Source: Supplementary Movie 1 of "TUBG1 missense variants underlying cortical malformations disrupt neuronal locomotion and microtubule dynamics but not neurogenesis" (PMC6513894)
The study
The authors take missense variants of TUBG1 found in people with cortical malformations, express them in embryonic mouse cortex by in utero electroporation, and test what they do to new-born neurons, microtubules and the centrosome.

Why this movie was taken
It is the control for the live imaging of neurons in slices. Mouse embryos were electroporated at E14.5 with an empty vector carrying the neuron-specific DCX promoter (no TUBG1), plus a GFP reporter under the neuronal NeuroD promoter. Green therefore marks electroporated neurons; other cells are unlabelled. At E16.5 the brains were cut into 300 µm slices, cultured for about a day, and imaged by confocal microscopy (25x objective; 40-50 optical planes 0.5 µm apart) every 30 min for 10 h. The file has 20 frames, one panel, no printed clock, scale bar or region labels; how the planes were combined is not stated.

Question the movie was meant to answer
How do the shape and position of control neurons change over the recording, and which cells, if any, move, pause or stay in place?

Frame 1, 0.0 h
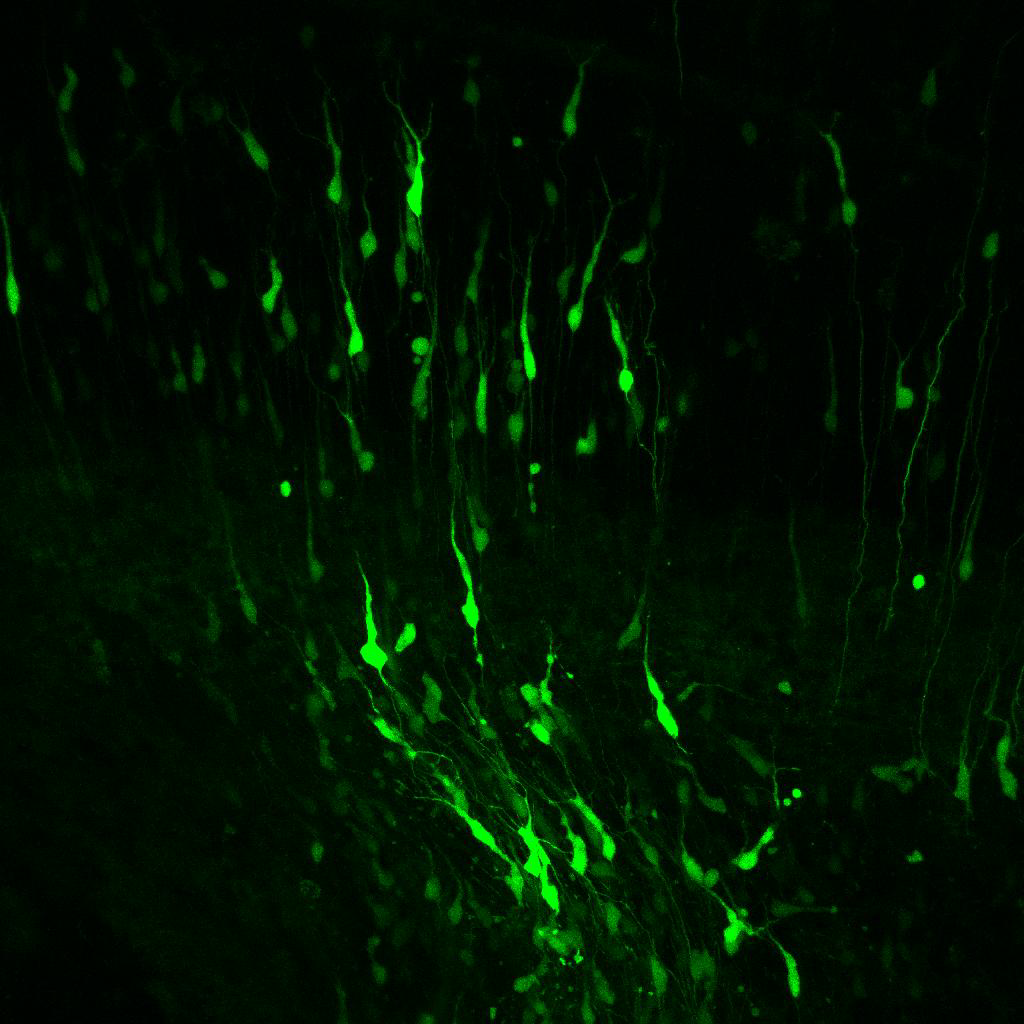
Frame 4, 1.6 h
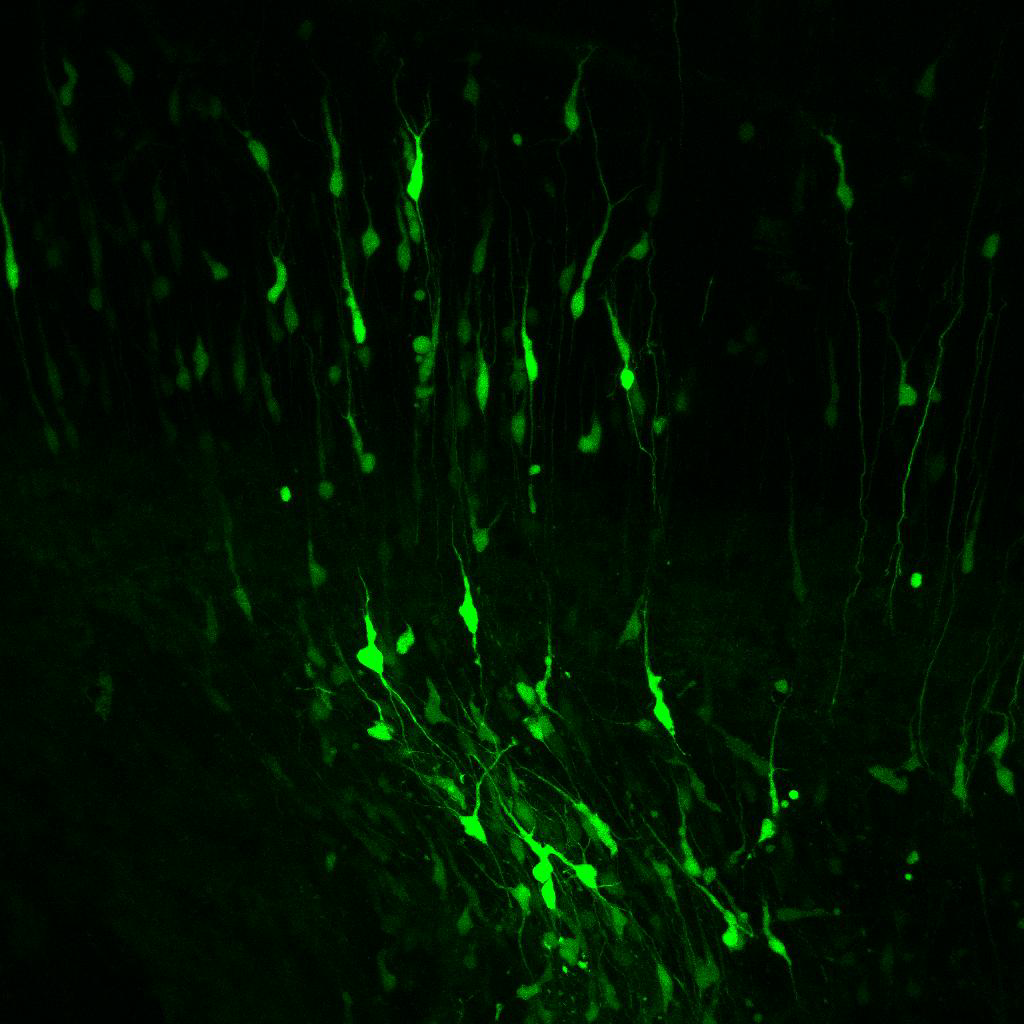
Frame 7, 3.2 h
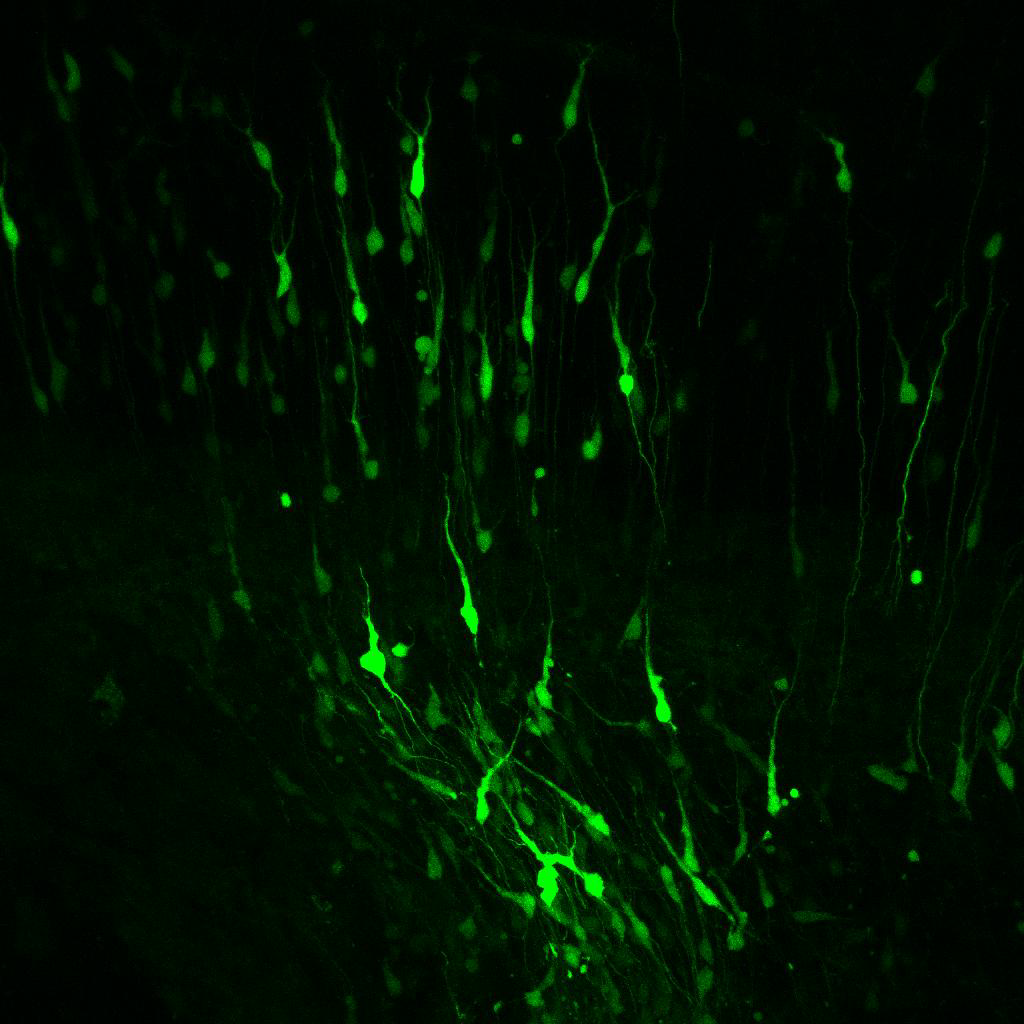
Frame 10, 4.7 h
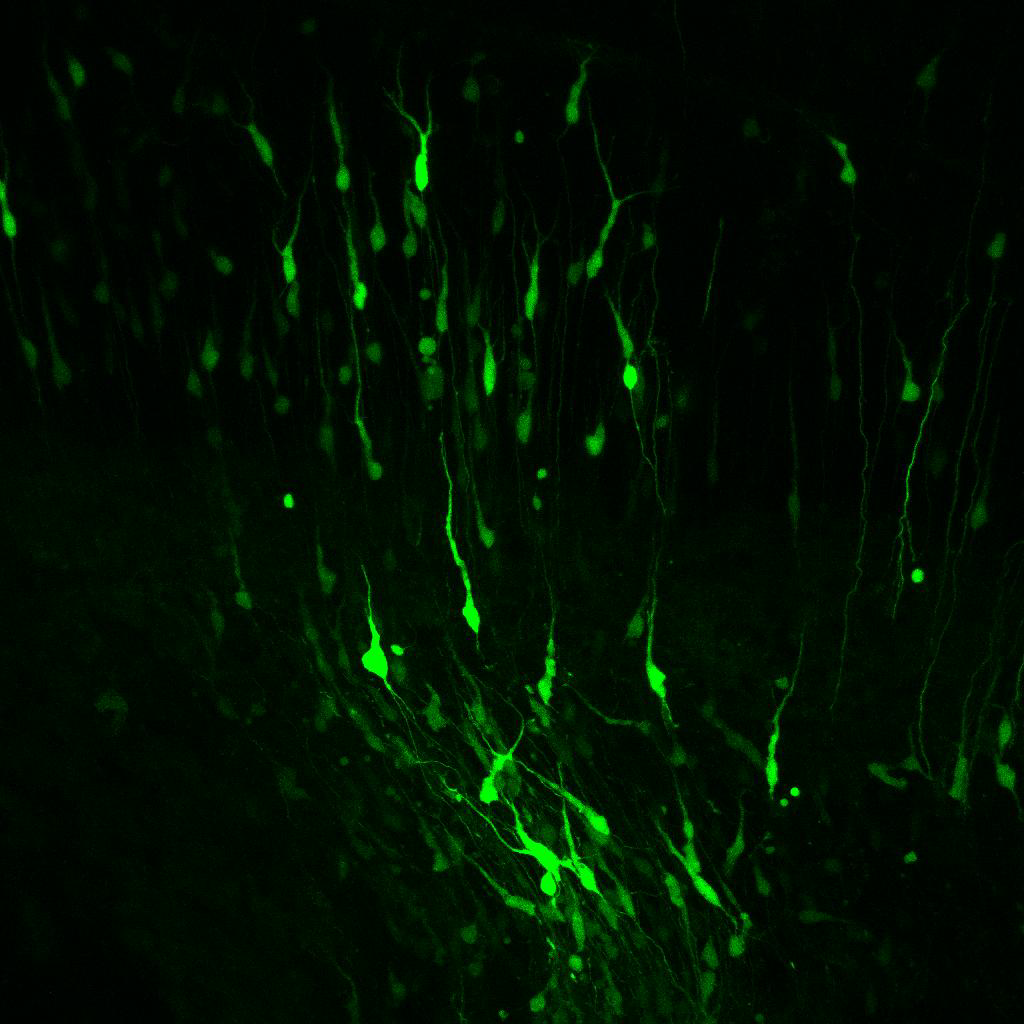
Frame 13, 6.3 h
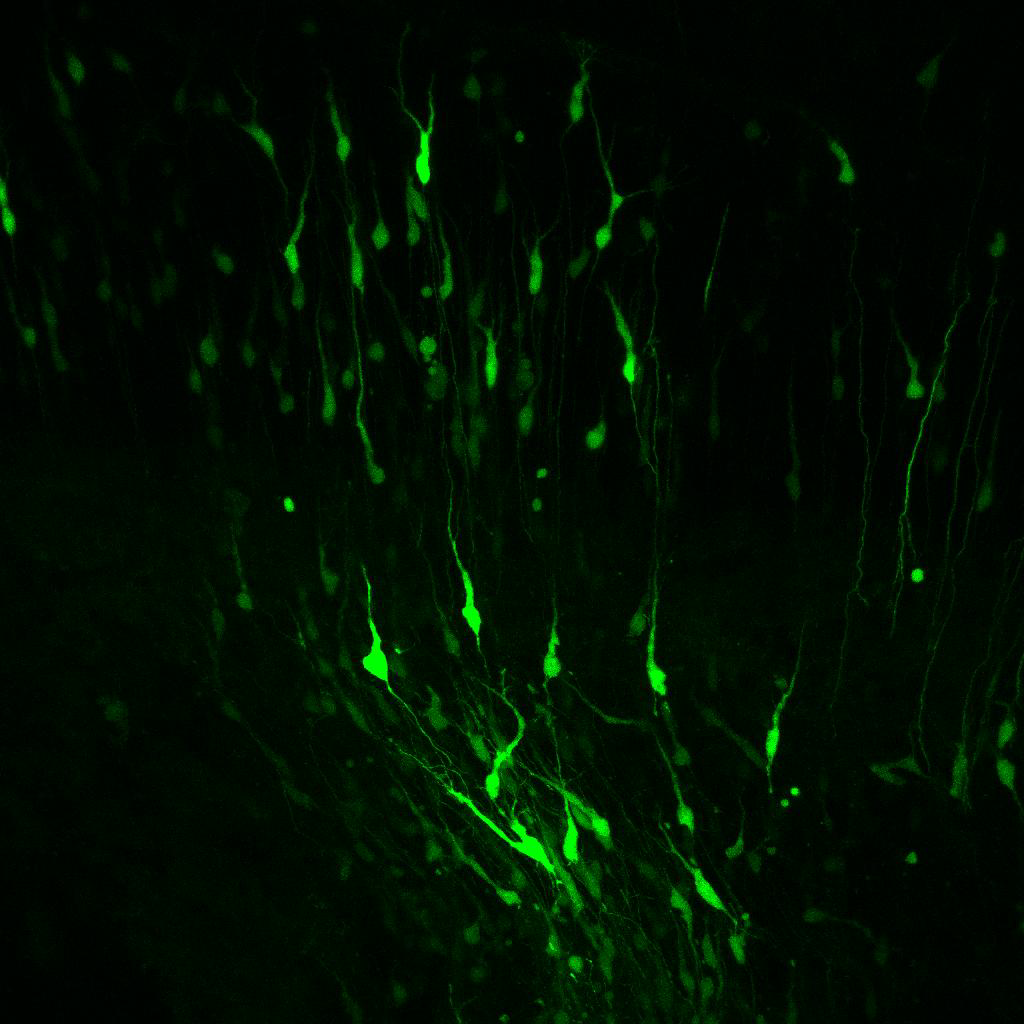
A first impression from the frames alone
Bright neurons line up at one depth and none crosses the soma-poor band in 10 h. Seen: by about 5.3 h four bright bipolar neurons hold their somata at nearly the same depth, with leading processes reaching into a band with few labelled somata. One inches forward in two steps, and the others gain little. The level also lies close to where neurons change from oblique to radial orientation. Established knowledge: the subplate lies near this boundary and is reported to influence the multipolar-to-bipolar transition. Inference: this level may be a checkpoint or a change of substrate, where processes probe ahead before somata are released. Four cells in one slice could also align by chance.

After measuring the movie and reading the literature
Most neurons wait here, but some cross
In one mouse brain slice, 10 of 13 young neurons followed at the lower edge of the forming cortex moved little in 10 hours, yet one started level with the waiting cells and crossed without stopping, so this depth is not a barrier and whether it is a true waiting point cannot be told from the film.

What cannot be settled comes first. This is one slice without a subplate or glial marker; the two other control movies are too dense or hazy to time pauses against depth, and the zone beneath was too crowded to count. A cause for waiting at this depth is therefore untested.

Newborn cortical neurons climb from the intermediate zone into the cortical plate. The first reader saw four bright neurons held at one depth beneath a sparsely labelled band, none crossing in 10 h.

For the bright cells this holds: 0 of 4 cross. They form a loose row 23-29 um deep. After correction for uneven tissue drift they rise about 5, 5, 18 and 40 um, and the last is still rising at the end.

It does not hold for all neurons. A dim bipolar neuron starts level with the second bright cell and rises about 60 um through the whole band, fastest inside it at about 21 um/h, and slows above it. Another waits inside the band for 4.5 h, then climbs about 66 um. Two more are caught leaving or entering the band. One complete crossing excludes a barrier; it does not show that crossing is routine.

A census goes partly against dismissing the idea. Of 13 cells at this level, 10 rose less than 20 um (median 6), including 7 of 9 dim cells; in the cortical plate 5 of 13 did (median 24). The difference is borderline (p = 0.045 by rank, 0.11 by count) and fades when two late-entering movers are added (0.12, 0.25). Bright and dim cells at this level did not differ (p = 0.49), so brightness does not explain the hold. Cell acceptance was by eye and not blind.

The paper's Fig. 3a control panel is this movie's last frame. Its drawn paths appear to include three of the dim movers and none of the four bright cells. Most controls are scored as migrating, and by E18.5 only about a fifth remain in the intermediate zone. In what I read, pauses are plotted, but not against depth.

A pause just under the subplate before locomotion is already in print for wild-type multipolar neurons (PMC7103628), and matrix there affects entry (PMC11239934). What remains is only that the waiting cells here are mostly bipolar.

Best reading, about even odds: unsynchronised migration, with the known pause beneath the subplate a close rival. A marked-subplate control series, tracked blind, would decide.

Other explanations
1. The known pause under the subplate before locomotion (about 40%). For: depth; 10 of 13 cells slow; wait then release; published in wild-type slices (PMC7103628). Against: published pausers are multipolar whereas the four are mostly bipolar; one cell passes without stopping; two slow cells also sit higher, at y 426-445 (rises 6 and 7 um), so slowness is not confined to the row; no marker.
2. High expression or position near the cut surface slows bright cells (about 10%). Came out against: within the level, 4 bright cells rise 5, 6, 18, 26 um and 9 dim cells have median 5 um, p = 0.49. Small sample.
3. A barrier that stops every cell for 10 h: excluded by 1 crosser.
4. Drift hiding advance: real (about 18 px at left) but corrected rises there remain about 5 um.
5. Detection bias: fast dim cells emerging from haze are missed at frame 1, so the census overstates slowness in the band; adding two late entrants removes significance.
6. Display artefact or repeated frames: no.

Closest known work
Nearest: PMC7103628 (opened in passages), a review by the group that did the work: in slice time-lapse, wild-type multipolar neurons pause just under the subplate, then switch to locomotion. Same: depth, pause, release. Differs: multipolar cells and identified subplate. Its primary paper (Science 2018) was not opened. What is left as new: only that mostly bipolar control cells hold near this level, in one unmarked slice.
PMC11239934 (opened in passages): E14.5 electroporation; neurons stack beneath the subplate when matrix is digested or Adamts2 reduced. Differs: perturbation.
PMC7596244 (opened in passages): macaque; long pre-migratory pauses, mostly bipolar cells. Differs: species and zone (germinal).
PMC10957175 (abstract only): subplate/IZ matrix promotes the multipolar-to-bipolar transition.
PMC6513894 (source, opened).

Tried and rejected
First automatic blob linking: missed the plainly visible x 800 crosser, failing its positive control, so its rates carry no weight, though their direction goes against my best reading. Replaced by path tracking with kymograph check, where acceptance was by eye and not blind. Strips of the deeper zone, y 680-980: too crowded and oblique to count, so I could not test whether the level is slower than the zone below it. My earlier idea that brightness explains the hold was tested and not supported. Automatic peak track of a dim right cell (x 625) jumped to a neighbouring process. Whole-image registration replaced by debris. Projections of Movies 2 and 16 did not allow pause tracking. No chance test of alignment: the four were chosen after seeing them.

